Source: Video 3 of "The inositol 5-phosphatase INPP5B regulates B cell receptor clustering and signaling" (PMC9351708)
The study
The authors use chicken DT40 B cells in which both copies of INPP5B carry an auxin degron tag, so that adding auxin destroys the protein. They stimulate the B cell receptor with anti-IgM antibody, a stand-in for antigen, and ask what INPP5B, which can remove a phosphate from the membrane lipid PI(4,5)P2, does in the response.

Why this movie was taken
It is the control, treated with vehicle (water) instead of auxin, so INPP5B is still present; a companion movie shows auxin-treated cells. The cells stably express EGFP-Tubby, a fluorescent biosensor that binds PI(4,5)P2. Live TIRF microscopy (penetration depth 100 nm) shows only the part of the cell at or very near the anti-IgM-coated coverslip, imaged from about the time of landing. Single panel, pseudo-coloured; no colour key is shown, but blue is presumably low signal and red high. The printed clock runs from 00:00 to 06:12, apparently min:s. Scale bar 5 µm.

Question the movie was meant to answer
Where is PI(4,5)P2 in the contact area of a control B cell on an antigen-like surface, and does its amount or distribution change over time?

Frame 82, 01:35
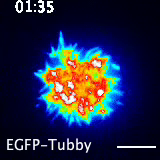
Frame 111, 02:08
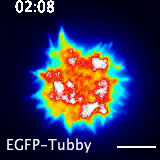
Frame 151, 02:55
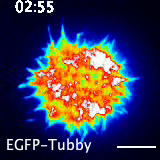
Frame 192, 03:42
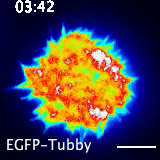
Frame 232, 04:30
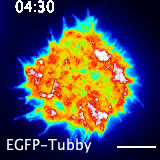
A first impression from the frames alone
Low-Tubby zones grow from spots that stay fixed for minutes. Seen: a small low-signal spot lies at nearly the same place relative to the glass from about 01:24-01:35, recurs near 02:28, and persists through 04:47. It then becomes part of the central dim band. A second spot near the lower-left margin, clear by about 03:11, also stays put and becomes the lower-left dim zone. A third dim area appears toward the upper margin from about 04:47-05:29. The late central loss therefore looks like expansion from pre-existing sites rather than a uniform fade. Known: freely diffusing PI(4,5)P2 should refill a submicrometre gap within seconds. Inference: something immobile holds these sites. Candidates are locally lifted membrane, an organelle pressing on the cortex, a cortical or receptor-cluster barrier, or a fixed PLCγ2 or INPP5B sink. The background does not explain why the sites are pinned or why they enlarge together after about 04:40.

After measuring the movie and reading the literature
Dim spots stay put but barely widen
In one control B cell spreading on anti-IgM glass, three small spots dim in a PI(4,5)P2 sensor keep nearly the same place for minutes, and the later large dim centre comes mostly from the surrounding membrane fading down to their level, with little widening of the spots themselves.

The question is whether the late dim centre of this control B cell spreads from small spots held in place, and what holds them. The second part cannot be tested here: no movie has a membrane or height channel, and this cell has no BCR channel.

The spots are real in this one cell. Two central sites stay among the five deepest minima in 13 of 13 windows, and the lower-left site in 11 of 11 from frame 106, nearly all within 1-3 px. Dim minima recur far above chance and, at intermediate lags, outlast bright foci; at the longest lag, one window pair, they do not.

Growth is mostly apparent. Site A keeps a half-depth radius near 0.6 µm throughout, while B and C widen slightly; synthetic holes show that widening would have been caught. The surroundings sink towards A's core and its contrast shrinks. Area below a fixed colour level rises from 56 to 1610 px after frame 191, yet area below 85% of each frame's own median falls from 870 to 718. Uniform dimming of the frame-191 pattern predicts 1097 of the 1414 final low pixels. The fade is not perfectly uniform: nearness to the sites still predicts late dimness (partial r 0.32), and 77% of the late low area connects to them. Merging of neighbouring dips therefore contributes.

Site A drops in frames 75-79, but a shallow dip was there before and a bright patch crossed just beforehand, so this is not evidence of a hole opening.

What pins the spots is open. Fixed dim spots also occur with LifeAct in two control cells and, less steadily, with Tubby in one INPP5B-depleted cell. I infer a general contact feature such as local membrane lift, about 45%. A receptor-cluster lipid sink is the main rival: the paper's two-colour cell shows a low-Tubby spot inside a BCR outline becoming a larger patch, although that spot and Video 2 clusters move more than these sites. An optical defect is weakly disfavoured at A and not excluded at B.

The paper shows this cell in Figs 4A and S3D and reports loss of foci and peripheral redistribution, but not pinned spots. Related T cell work shows zone-wide Tubby loss. What remains new is narrow: three dim sites, fixed and nearly constant in width, in one control cell, cause unknown.

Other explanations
1. Receptor-cluster PI(4,5)P2 sink held by immobilised anti-IgM (about 25%). FOR: in the paper's one displayed two-colour vehicle cell, a low-Tubby spot lies inside a BCR outline and becomes a larger patch; pooled foci lose Tubby as BCR rises, n = 20 foci. AGAINST: that spot shifts about 1 µm by eye and another low zone lies outside outlines; in V2, 7% of early BCR peaks recur within 2 px by frames 201-227 (cluster merging weakens this test).

2. Fixed optical or coverslip defect (about 15%). FOR: exact fixity; in V5 the ratio is 0.67-0.73 from frame 31 at one spot and 0.69-0.81 at the other; B is dim from first coverage. AGAINST, for A only: core nearly equals surround in frames 55-74. The flat pre-contact background at A is close to black and hardly informative.

3. Other causes: organelle or ER-membrane junction geometry, cortical barrier (about 15%). Untested.

4. For the growth, a spreading depletion front. A argues against it; small widening of B and C, merging of dips and the 0.32 partial correlation with nearness leave a minor proximity-linked component open.

5. Bleaching may contribute to the fade: interior median falls 0.618 to 0.485 in V3 (frames 191-311) and 0.61 to 0.56 in V4 (frames 200-320), one cell each.

6. Compression or colour artefact: unlikely, since spots persist in 20-frame means under both inversions, but cyan levels (about 0.34-0.40) are poorly resolved, so core floor values are uncertain.

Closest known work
Nearest opened: PMC9351708 (the source). Same cell and probe; reports loss of Tubby foci, peripheral redistribution and low Tubby at BCR clusters. Left as new: the dim sites in this cell are fixed for minutes and nearly constant in width.
PMC6162341 (opened in part): EGFP-Tubby and F-actin fall together across the cytotoxic T cell synapse from about 2 min while phosphatidylserine stays constant; zone-wide, confocal, no pinned sub-micrometre sites.
Abstracts only, not opened: PMC10445746 (tubby domain segregates to E-Syt3-rich ER-plasma membrane junctions, so Tubby need not map lipid alone), PMC4361759 (TIRF of T lymphocyte membrane dynamics), PMC13581894 (INPP5K and PI(4,5)P2 in CD19 microclusters). Xu 2017 and Wang 2017 are known only through the source's citations.

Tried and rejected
Expansion as the main process: disfavoured by A's constant half-width, with synthetic holes as positive control; slight widening of B and C kept as counter-evidence. Wholly uniform fade: also not exact. Whole-field drift: 0-2 px. Sudden opening of A as a new hole: withdrawn, because a shallow dip and a passing bright patch precede the step. INPP5B requirement: not supported by one depleted cell. BCR clusters as fixed anchors: V2 test came out against, but weak. The first component analysis failed with an error and was rerun. Frozen frames: near-identical pairs only at frames 4-100, none late.

